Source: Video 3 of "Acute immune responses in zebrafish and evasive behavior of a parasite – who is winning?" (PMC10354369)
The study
The authors infect zebrafish larvae with the ciliated skin parasite Ichthyophthirius multifiliis (white spot disease) and use gene expression and live imaging to study the early host response and the parasite's behaviour. Imaged larvae carry green neutrophils (MPX:GFP) and red macrophages (Mpeg:mCherry).

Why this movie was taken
It accompanies still images of the same 12-day-old larva, 5 hours after infection, and records the parasites live. The larva is anaesthetised and embedded in low-melting agarose. The view is the part of the body between the anal opening and the tail fin; three parasites are on the ventral side. They are probably the bright round bodies along the lower side of the fish, but nothing in the frames labels them. There is a single greyscale panel; the channel is not stated, so brightness should not be read as neutrophils or macrophages. The microscope (probably the fluorescence stereo microscope), frame interval, duration and scale are not given. About half of the frames are repeats.

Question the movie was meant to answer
Do the parasites in the living larva show any movement during the recording, and if so, of what kind?

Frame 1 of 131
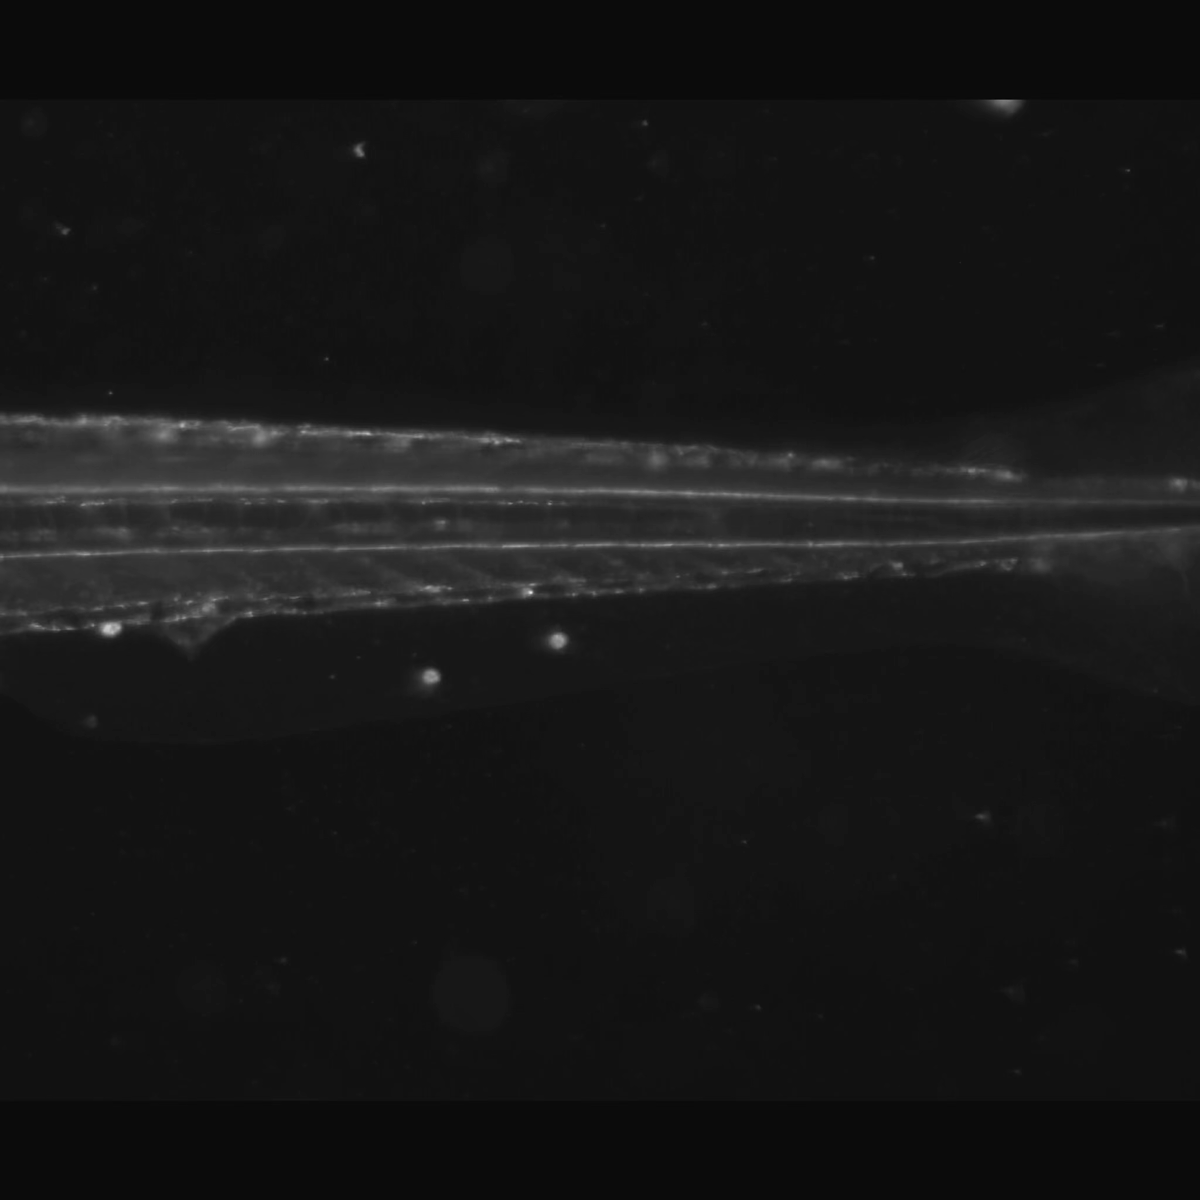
This is the tail of a living zebrafish larva whose skin has been colonised by Ichthyophthirius. The notochord runs as a darker rod between two bright boundaries, with muscle above and below; faint oblique lines in the ventral muscle are probably the myosepta between segments. Below it the thin ventral fin fold, little more than two epidermal sheets around sparse mesenchyme, shows only as a faint outline, and the tail fin begins to flare at the posterior end. A small triangular outgrowth on the ventral margin may be the vent region or the early anal fin.

In this disease, free-swimming theronts bore into the epidermis and become trophonts, which feed on host cells and fluids. Trophonts keep their cilia and are known to turn within the pocket they occupy, which probably helps them gather food. The movie asks whether these parasites, only 5 hours in, are already moving.

Three compact, rounded bodies are the likely parasites: one against the ventral body margin near the outgrowth, and two farther back within the fin fold. They are separate and look intact, with slightly uneven brightness inside. Anaesthesia and agarose should quiet the host's muscle, not necessarily parasite cilia. A single frame cannot show motion, and immune cells cannot be identified from brightness here.

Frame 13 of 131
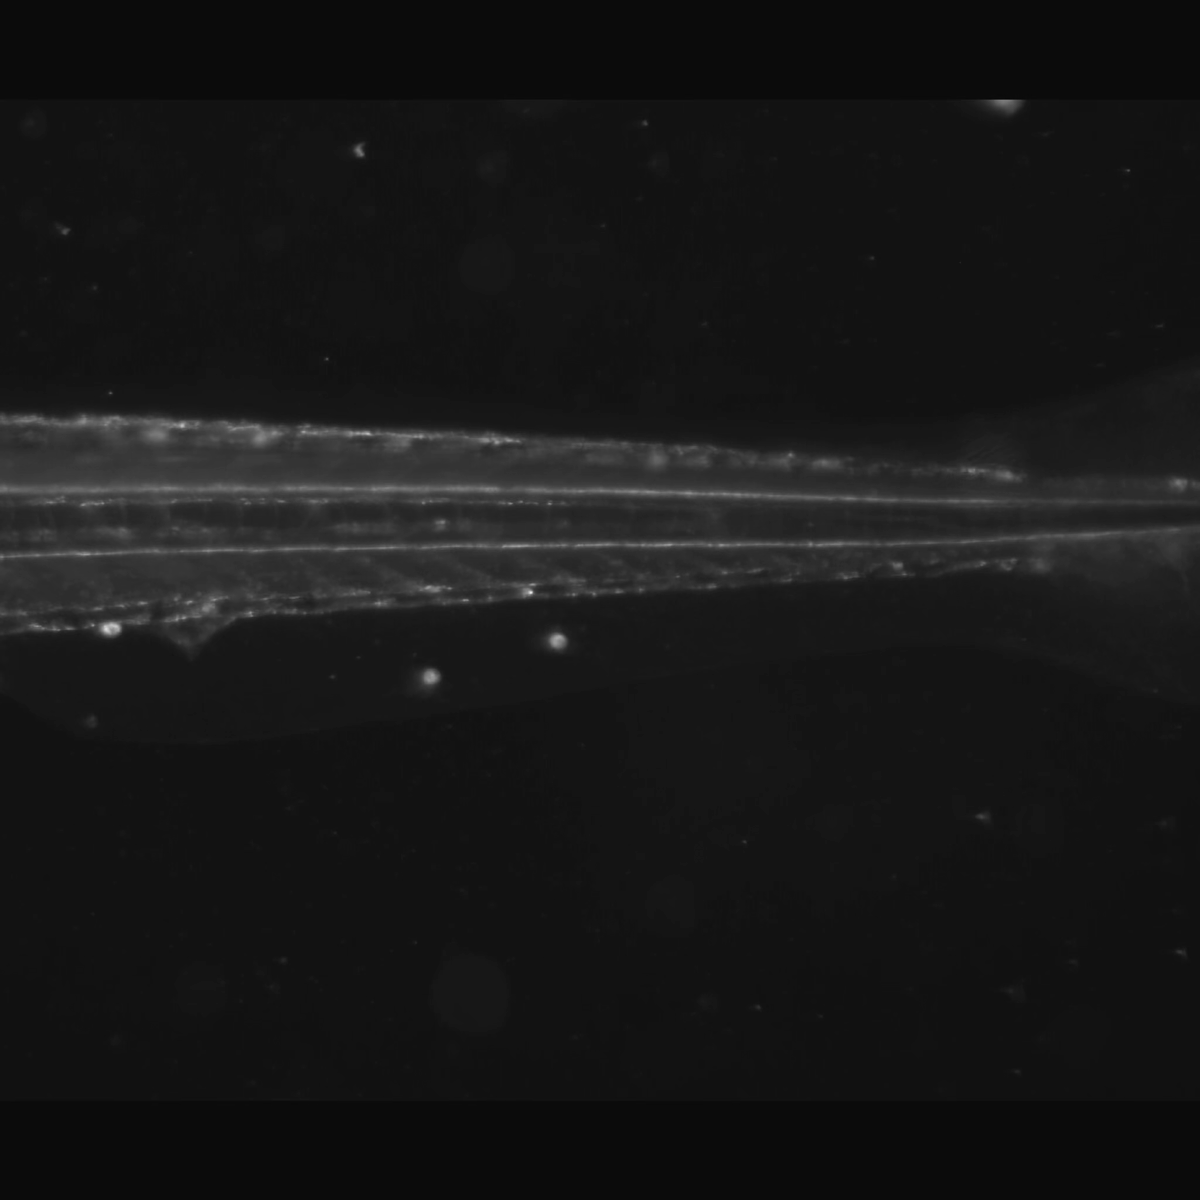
The parasites hold their places in the skin, but the one against the ventral body margin near the triangular outgrowth may be active inside its pocket. Its outline stays put while its interior changes: a fairly evenly bright body now shows a darker spot within a brighter surround. The neighbouring host tissue keeps its position, so the whole fish shifting cannot explain this. The parasite could be turning on its cilia and bringing a different face into view, or a contractile or food vacuole could be filling. With one change and no followed feature, rotation is only a guess.

The two parasites in the fin fold keep their sites too, yet they are not inert. The anterior one shows a new pattern of brighter and darker patches in nearly every new image, and the posterior one's brighter sector swings a little toward the head, while fixed spots in the host barely alter. All three are therefore probably stirring in place, and none tunnels visibly through the epidermis.

In the host, a diffuse bright patch beneath the dorsal margin moves toward the head by a bit under half its width. It may be a migrating cell, but its identity remains uncertain.

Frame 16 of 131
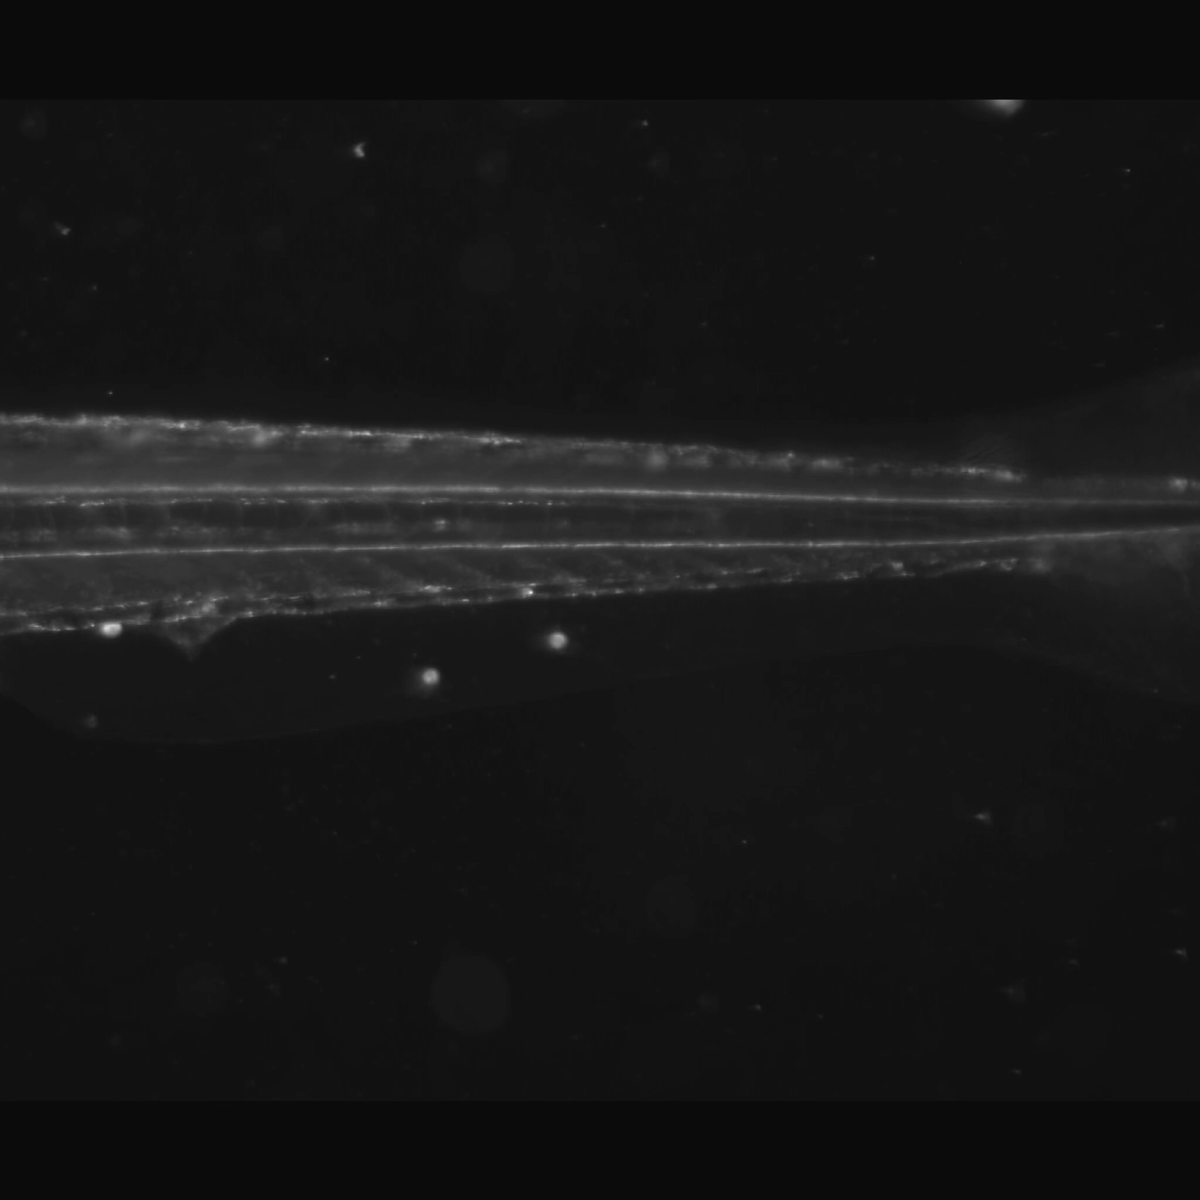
The parasite against the ventral body margin is still changing within a fixed position. The dark spot seen inside it has faded, leaving a compact body that is brighter along its dorsal side and dimmer ventrally. Since the adjoining margin and outgrowth keep their place and sharpness, the change probably belongs to the parasite, which makes a focus change less likely. Turning on its cilia could carry a dark region, perhaps a vacuole, out of view, or a contractile vacuole could have emptied as the cell expelled water. The spot was not seen travelling across the cell, so this does not separate the two.

The two parasites in the fin fold stay put. The posterior one's brighter sector has shifted from its dorsal side round toward the tail, which could be the start of a turn, and the anterior one again shows a new interior pattern.

Beneath the dorsal margin, the diffuse patch moves headward by about its own width and becomes fainter while the patch behind it stays still. This strengthens the case for a moving host cell, perhaps crawling through tissue or drifting slowly in a vessel, though its type remains unknown.

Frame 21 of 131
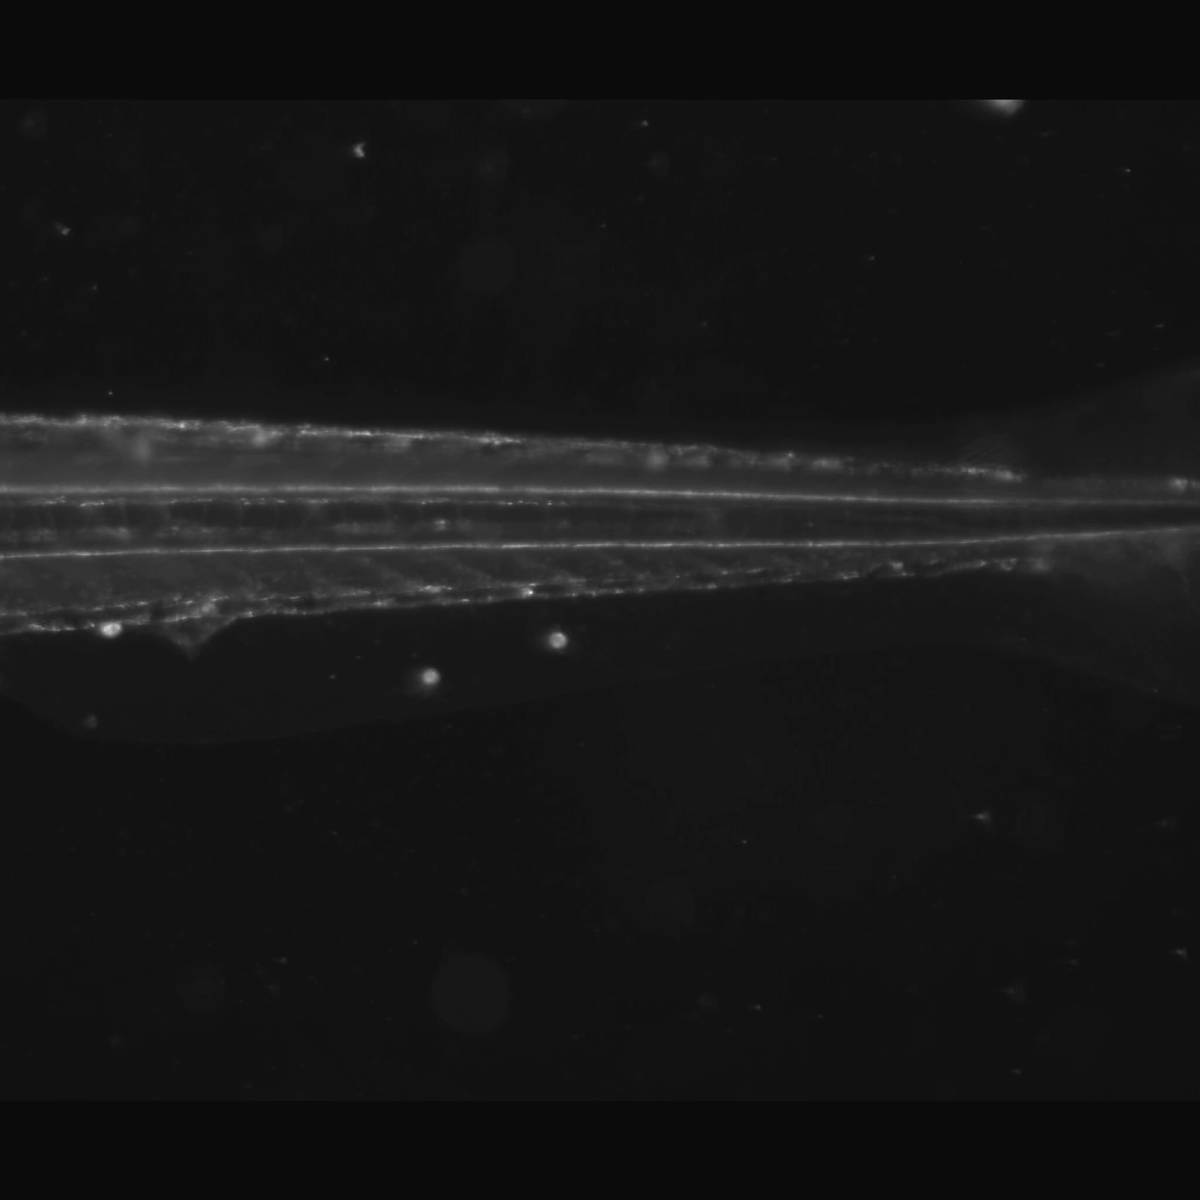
The parasite against the ventral body margin is still active in place: the dark interior region lost by the last note is back, within a brighter, rounder body, while the adjoining host margin stays still. Such a return fits a cell turning on its cilia and bringing the same region back into view, but a contractile vacuole refilling would also do this. The posterior fin-fold parasite now has a darker centre, and its bright sector has moved on from the dorsal-tailward edge to the tailward edge. That continues the sweep it had begun, so this cell is probably rotating in its site. Neither fin-fold parasite leaves its place.

The diffuse body beneath the dorsal margin has stopped its headward course and shifted ventrally over the muscle, becoming rounder and more distinct. This turn makes drift in a vessel running along the body less likely. My earlier reading as a host cell was also too narrow: its blurred width approaches that of the ventral parasites, so it could be another parasite moving through the flank skin at a different depth. Blur enlarges it, however, so a crawling leukocyte remains possible.

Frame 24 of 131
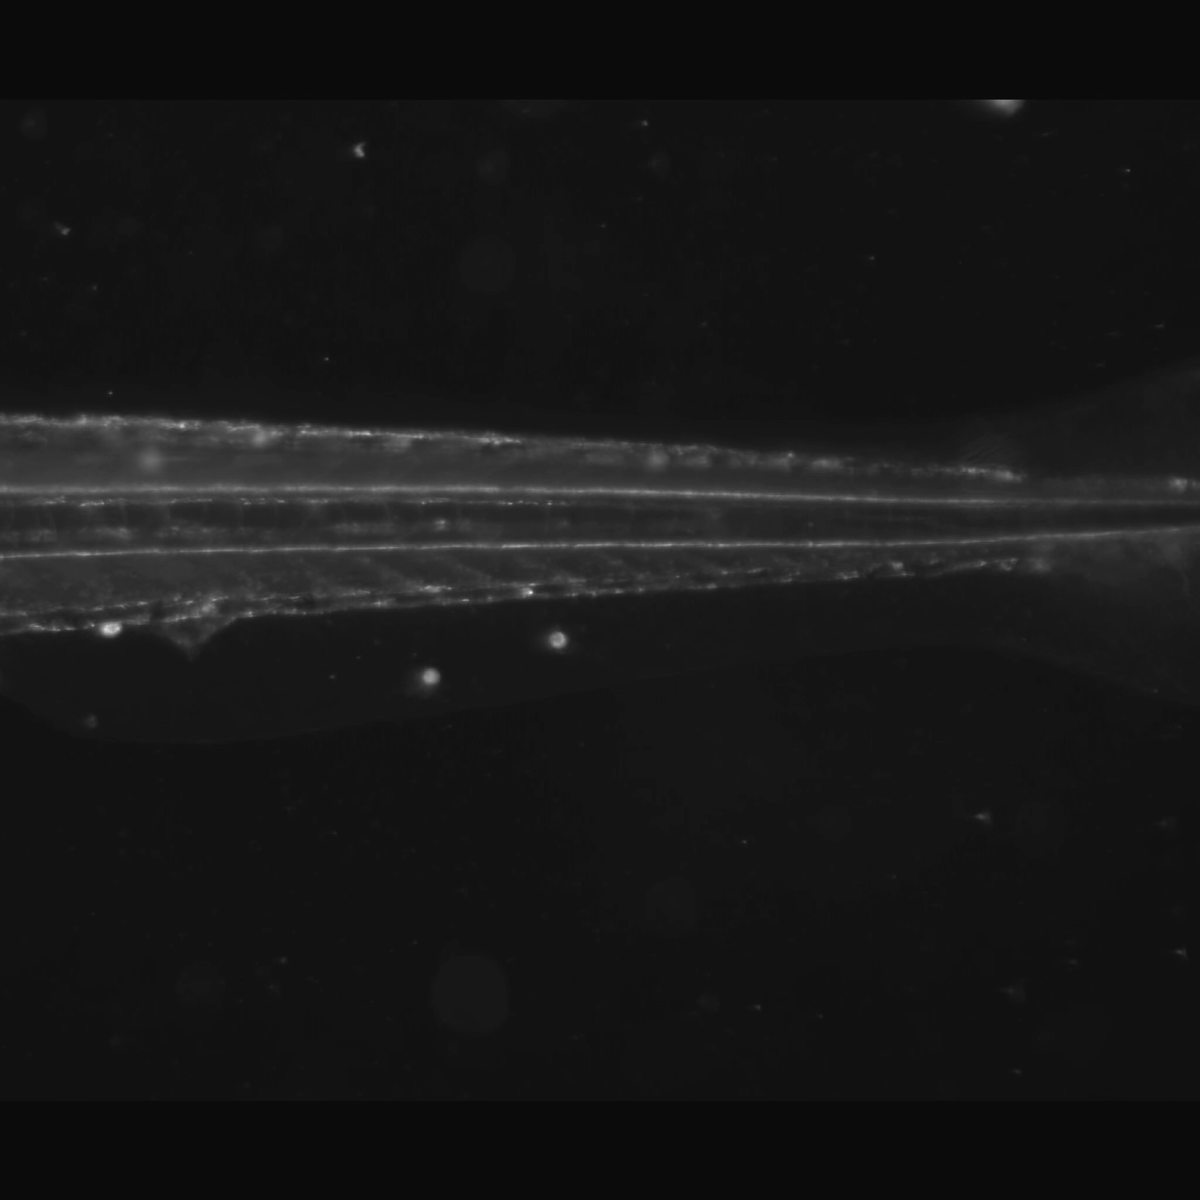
The diffuse body in the dorsal flank has now reversed its headward course: it travels steadily ventrally and tailward across the muscle, by about two-thirds of its own blurred width, while the patch behind it and the tissue edges stay still. Together with the earlier headward run, this makes a curving turn, which fits a cell steering itself better than one carried in a vessel. It stays round and shows no leading edge. That leans towards a ciliate gliding through the epidermis, since crawling leukocytes usually elongate, but the blur would also hide protrusions, so a leukocyte is not excluded.

The parasite against the ventral body margin keeps its place, but its brightness has swung across the cell: the bright band that lay along its dorsal side now lies along its ventral side, with the dark region still distinct between brighter borders. A swing from one flank to the other is easier to explain by the cell rolling about its long axis than by a vacuole emptying in place.

The posterior fin-fold parasite goes on turning. Its bright arc has moved from the tailward edge to the ventral-tailward edge, the same sense as before, with no change of site. The anterior one only changes its interior pattern.

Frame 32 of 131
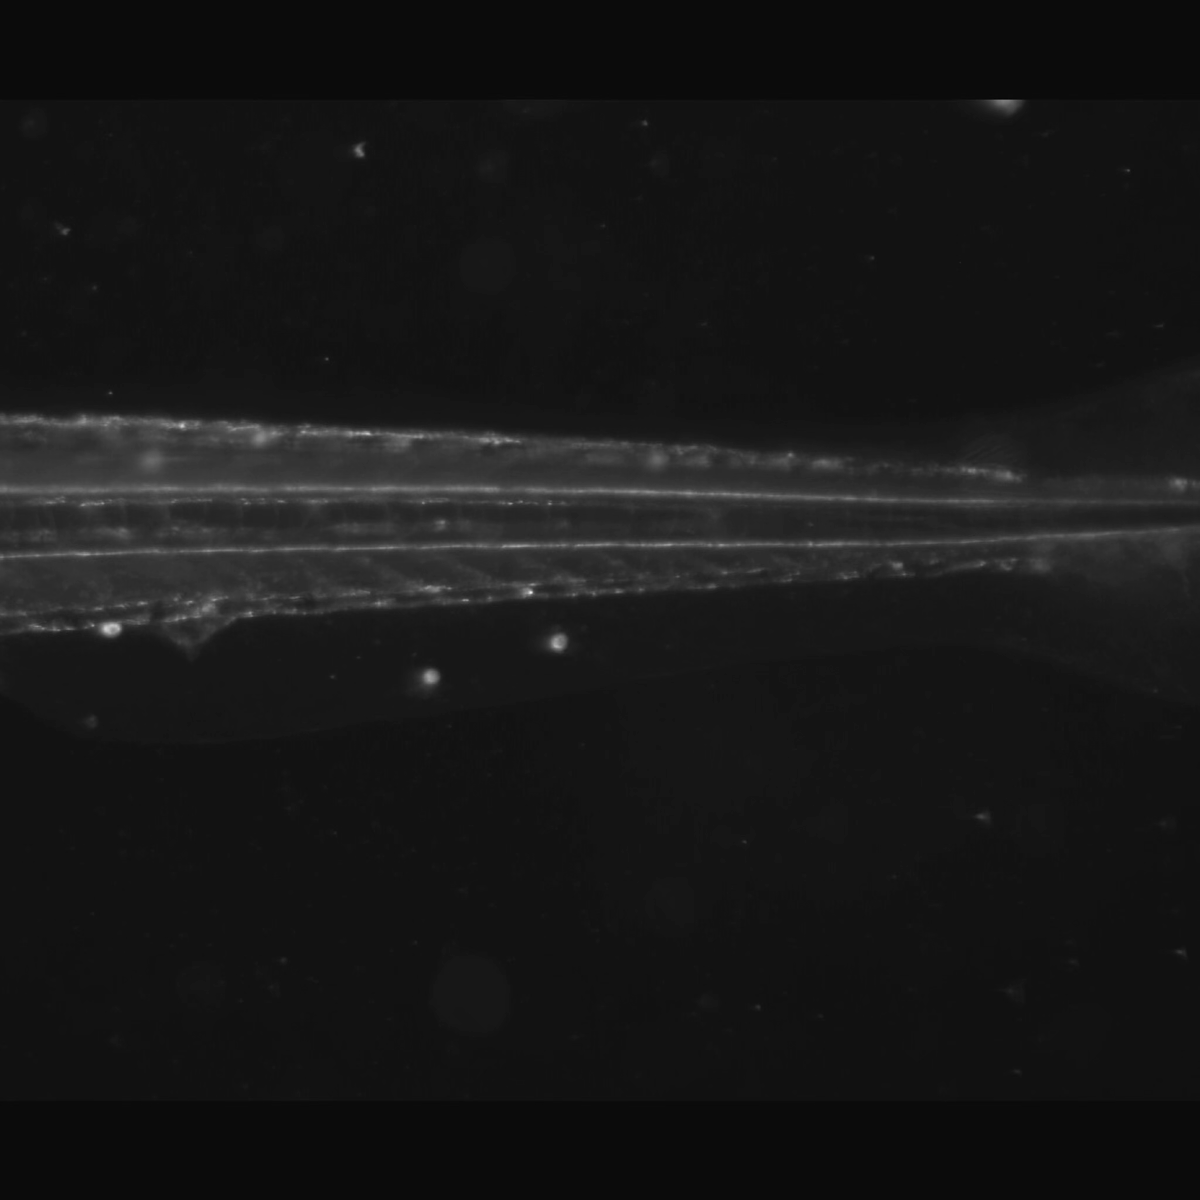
The posterior fin-fold parasite is rotating. Its bright arc has swept from the ventral-tailward edge, along the ventral edge, to the ventral-headward edge, roughly a quarter turn. With its earlier progress from the dorsal side this makes about half a turn, always in the same sense (dorsal, tailward, ventral, headward). The whole cell also steps ventrally by about a seventh of its width as it turns, while its anterior neighbour keeps its centre, so drift of the fish cannot explain it. A vacuole filling and emptying would not carry an arc round the cell, so ciliary rotation is much the better reading.

The parasite against the ventral body margin is still active without leaving its place. Its ventral bright band has broken up and the dark interior region is again distinct inside a brighter rim, an earlier appearance coming back, as a rolling cell would show.

The body in the dorsal flank has stopped after its turn tailward: it stays over the same stretch of muscle, round and blurred, with the patch behind it also still. Running, turning and now pausing fits a cell that drives itself, but both a gliding trophont and a leukocyte can stop and start, so its identity is no clearer.

